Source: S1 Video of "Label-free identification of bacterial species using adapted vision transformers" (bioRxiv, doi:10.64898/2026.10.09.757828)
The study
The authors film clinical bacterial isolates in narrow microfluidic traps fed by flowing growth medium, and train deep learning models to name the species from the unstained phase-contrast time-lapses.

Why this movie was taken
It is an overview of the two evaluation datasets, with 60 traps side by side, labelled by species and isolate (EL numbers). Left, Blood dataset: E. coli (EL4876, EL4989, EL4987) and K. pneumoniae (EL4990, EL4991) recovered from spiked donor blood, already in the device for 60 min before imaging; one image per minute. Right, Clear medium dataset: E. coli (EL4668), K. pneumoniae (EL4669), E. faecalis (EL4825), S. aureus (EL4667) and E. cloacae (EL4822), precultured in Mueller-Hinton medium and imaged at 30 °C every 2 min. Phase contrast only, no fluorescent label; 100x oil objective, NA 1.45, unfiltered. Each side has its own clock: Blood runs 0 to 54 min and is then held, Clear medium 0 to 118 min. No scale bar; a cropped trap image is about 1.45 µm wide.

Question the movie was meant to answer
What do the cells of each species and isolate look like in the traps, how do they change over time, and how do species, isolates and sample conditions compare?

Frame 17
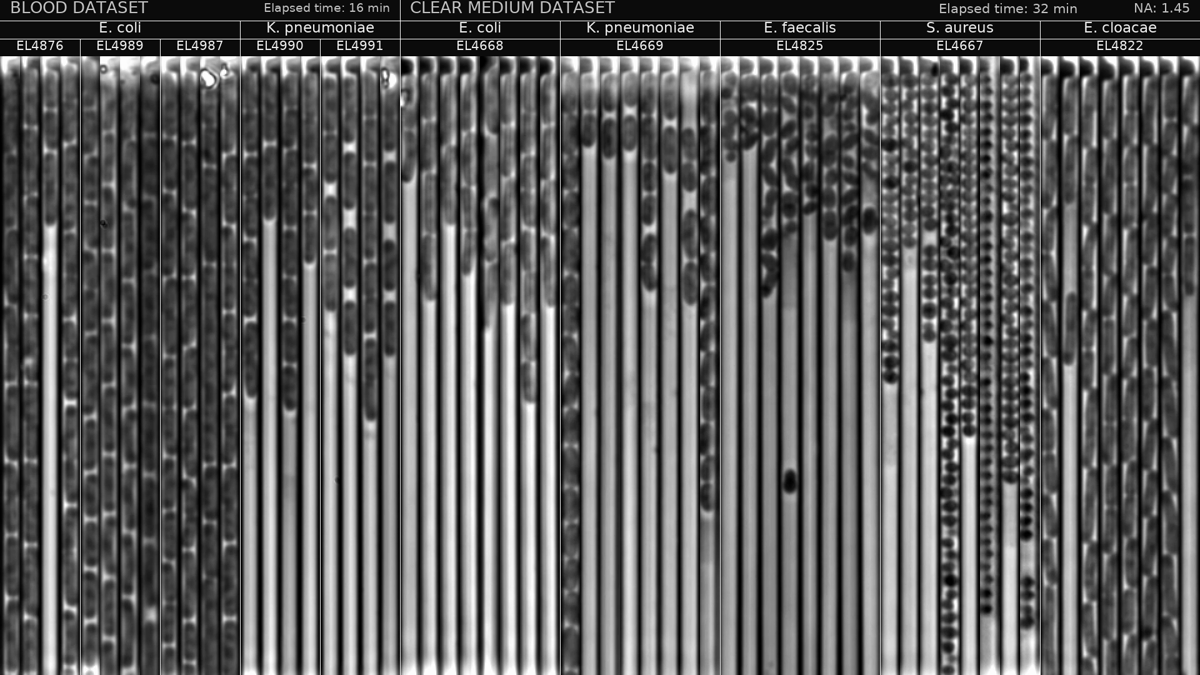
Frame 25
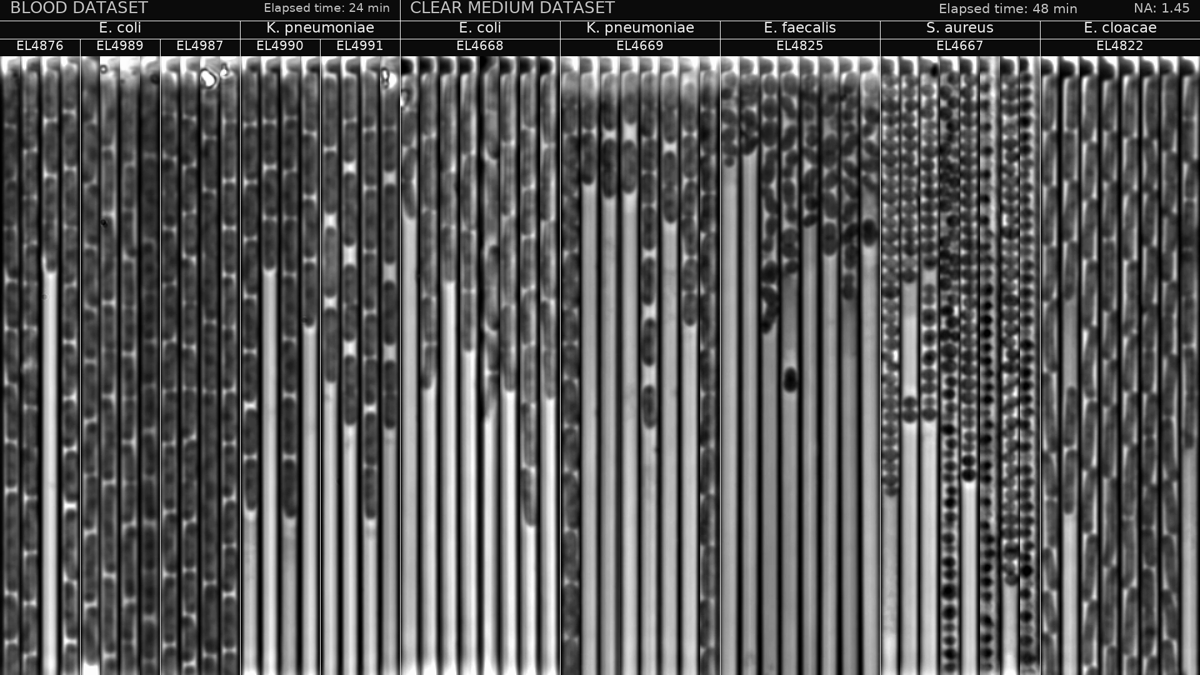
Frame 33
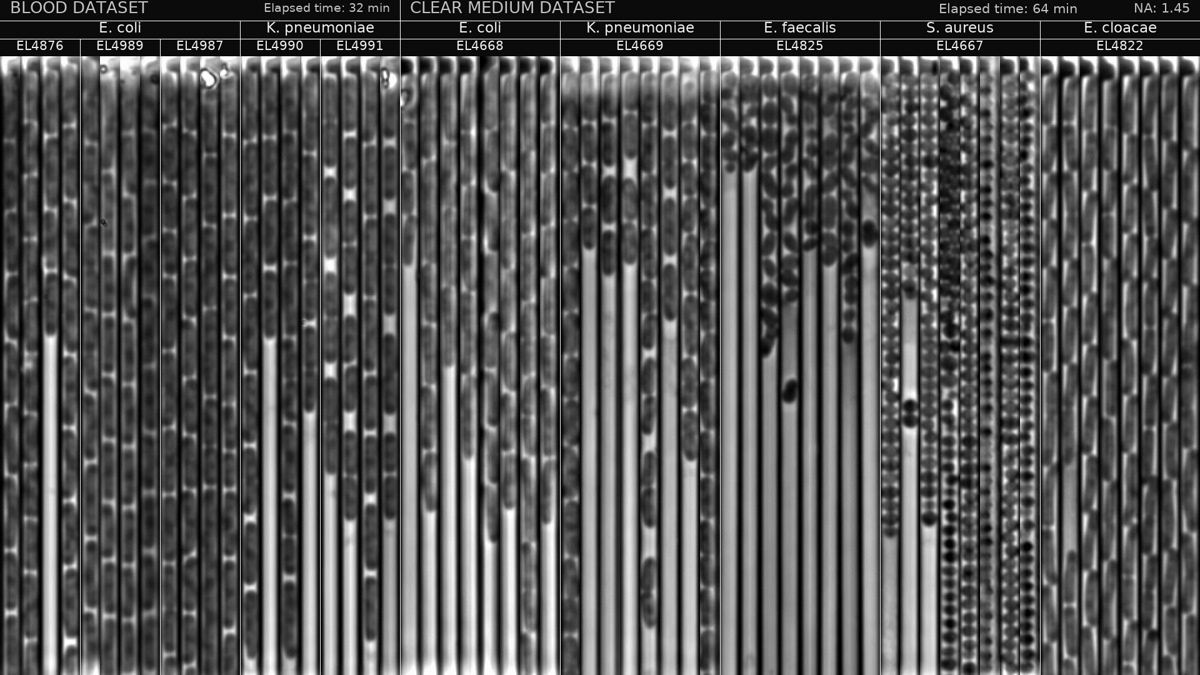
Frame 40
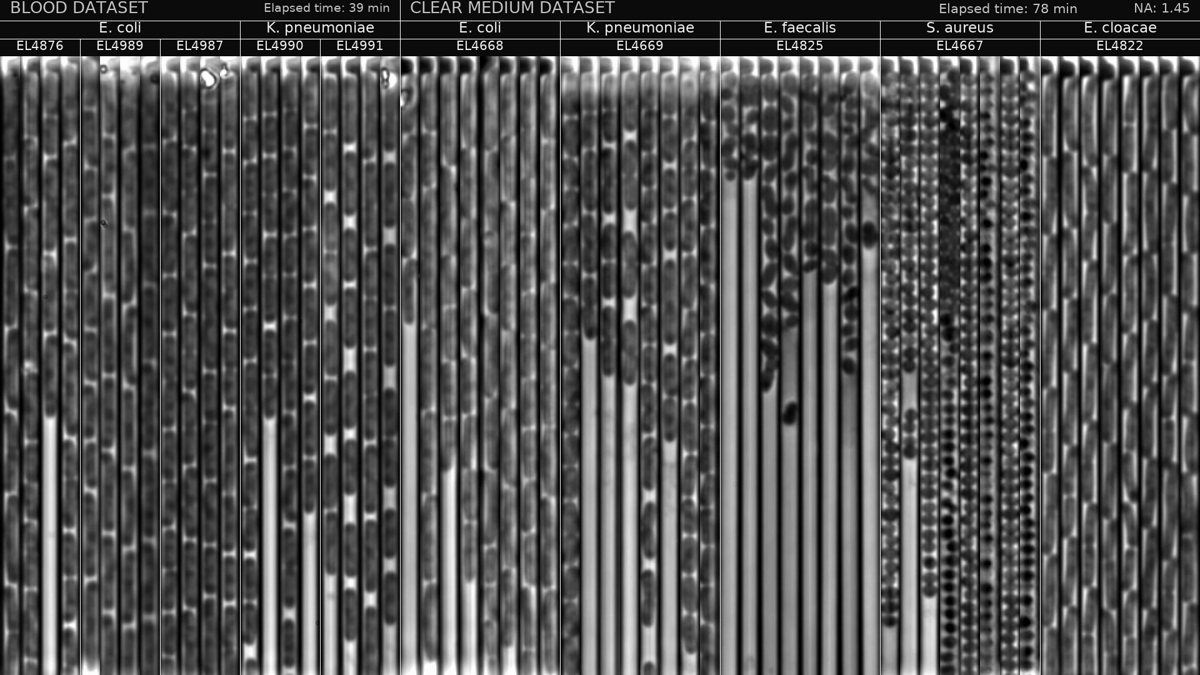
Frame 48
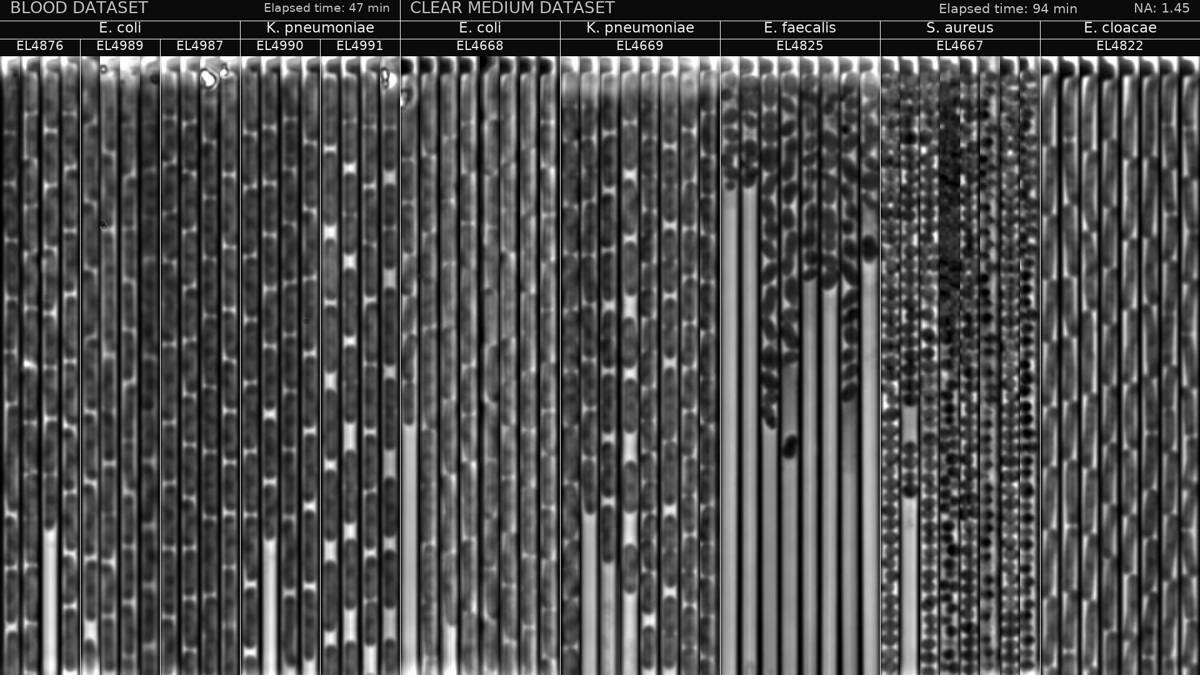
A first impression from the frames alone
Clear gaps between K. pneumoniae cells widen in step with growth while still transmitting the push. Seen: gaps wider than ordinary pole junctions persist for tens of minutes, move outward with the cells and widen; in EL4991 they lengthen at least as fast as the file. Passive spacers should keep a fixed width, and an unfilled leaky gap should close when pushed. Known: Klebsiella often carries a hydrated polysaccharide capsule that is nearly invisible in phase contrast. Inference: cells may keep secreting soft matrix into the junction, or medium may be drawn in and trapped by a good seal against the wall. The steady widening is the part that is unexplained.

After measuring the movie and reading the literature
Gaps between Klebsiella cells often snap open
In six filmed channels of one clinical Klebsiella isolate, clear gaps between cells growing in single file often snap open and then mostly widen more slowly than the cells lengthen, and in the last minute of recording gaps in all six channels widen together for a cause the movie cannot show.

No test available here can identify what fills the gaps or what moved them: there is no pressure record, capsule stain, dextran or acapsular strain. The first reader's phrase 'in step with growth' came out wrong.

What is seen is this. Bacteria in these traps usually meet pole to pole at a thin bright line. In K. pneumoniae EL4991, clear spaces lie between many cells, ride outward and widen. In sampled frames 42% of 106 gap measurements exceed about 0.7 um, against 0.9-12% in six other isolates. Trap 18 is an exception, staying mostly tight until the end. Isolate cannot be separated from chip, so this is not yet a property of the strain, still less of Klebsiella.

Cells lengthen about 3-3.5% per minute. Of 21 wide-gap tracks 18 widen below 3.3% per minute, and the four followed from frame 1 to 53 widen at 1.0-1.6%. Many junctions open abruptly: 17 one-frame openings of 4-10 pixels were counted, 10 with every other tracked gap changing by less than a pixel. Once open, 8 of 21 tracks widen without any clear step, so slow creep is real too.

Between 53 and 54 minutes, 23 of 23 matched open gaps in five EL4991 traps widen, by 10-144%, and Fig 1j shows a sixth trap doing so. In the four traps with usable segmentation, cells lengthen about normally, apart from one outlier, so time was not skipped. Other blood isolates show no general jump, but they ran on other chips and may not have received the same disturbance.

A change in flow pressure is a reasonable inference, because related protocols run this chip type at 200 mbar with back-channel control. Soft spacers released from a load would widen by similar fractions. Three of four tested traps fit that better than equal increments; trap 18 does not, and the size of the jump differs widely between traps. Gaps are as bright as empty lumen, and in EL4669 trap 34 gaps open and close as cells shift. Medium driven past leaky seals is therefore at least as likely as a polymer cushion.

The paper displays the gaps and jump in Fig 1j and S7 Fig, uncommented in the text examined. S39 Fig and the misclassification figures were not opened. The nearest paper opened, PMC12416834, describes the flow arrangement but no gap dynamics in passages returned. A logged pressure step, applied to EL4991 and an acapsular derivative on the same chip, would decide.

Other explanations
1) Medium entering leaky or sealed junctions under flow or pressure changes, no matrix: 0.45. For: shared last-frame jump, brightness like open lumen, steps concentrated at some junctions, EL4669 trap 34 where gaps open and close as cells detach and return near frame 20. Chip or run differences could explain the apparent isolate specificity. Against: similar fractional change in unequal gaps within 3 of 4 traps. 
2) Growth-coupled continuous secretion, the first reader's idea: 0.1. For: 8 of 21 tracks widen without a step. Against: most are slower than growth; largest changes take a frame. 
3) Focus, scaling, splice or time-skip artefact: 0.05. Against: cells lengthen about normally in the last frame and whole cells shift apart. S10 frame timing looks uneven near frames 13 and 33, so small mid-movie steps there may be timing.

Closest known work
Nearest opened (passages, not whole): PMC12416834, same laboratory's trap time-lapses including K. pneumoniae, with pressure-driven flow (200 mbar) and back-channel pressure control; no gap dynamics in passages returned. What is left as new is the gap measurement itself: snap opening, sub-growth widening and the shared last-frame widening. PMC9584937 (passages): same trap type, 200 mbar, medium ports depressurised after phenotyping. PMC12375708 (passages): the blood protocol, loading at 1000 mbar; nothing on gaps in passages returned. PMC5569112 (abstract only): osmotic swelling of Vibrio cholerae biofilm matrix, colony scale. PMC5938360 (abstract only): E. coli growth and size in mother-machine channels. PMC5576829, the original chip paper, was not available.

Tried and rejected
Full-width tracking near the trap exit gave false wide gaps after cells left the field; late, low positions were excluded. Automatic peak lists for frames 53-55 picked up cell texture and were discarded. A check's tracker lost most gaps at the jump (EL4991 n=11, S10 n=1, biased to small changes), so gaps were matched by order from edge lists. My earlier statement that undivided septa hold is withdrawn: two in trap 17 barely changed (1.13, 1.14) but one narrow junction in trap 18 opened 2.22x. Grey edges moving in empty lumen were not used as matrix evidence because E. coli trap 2 has a similar line. Synchrony of mid-movie steps between traps was not established.

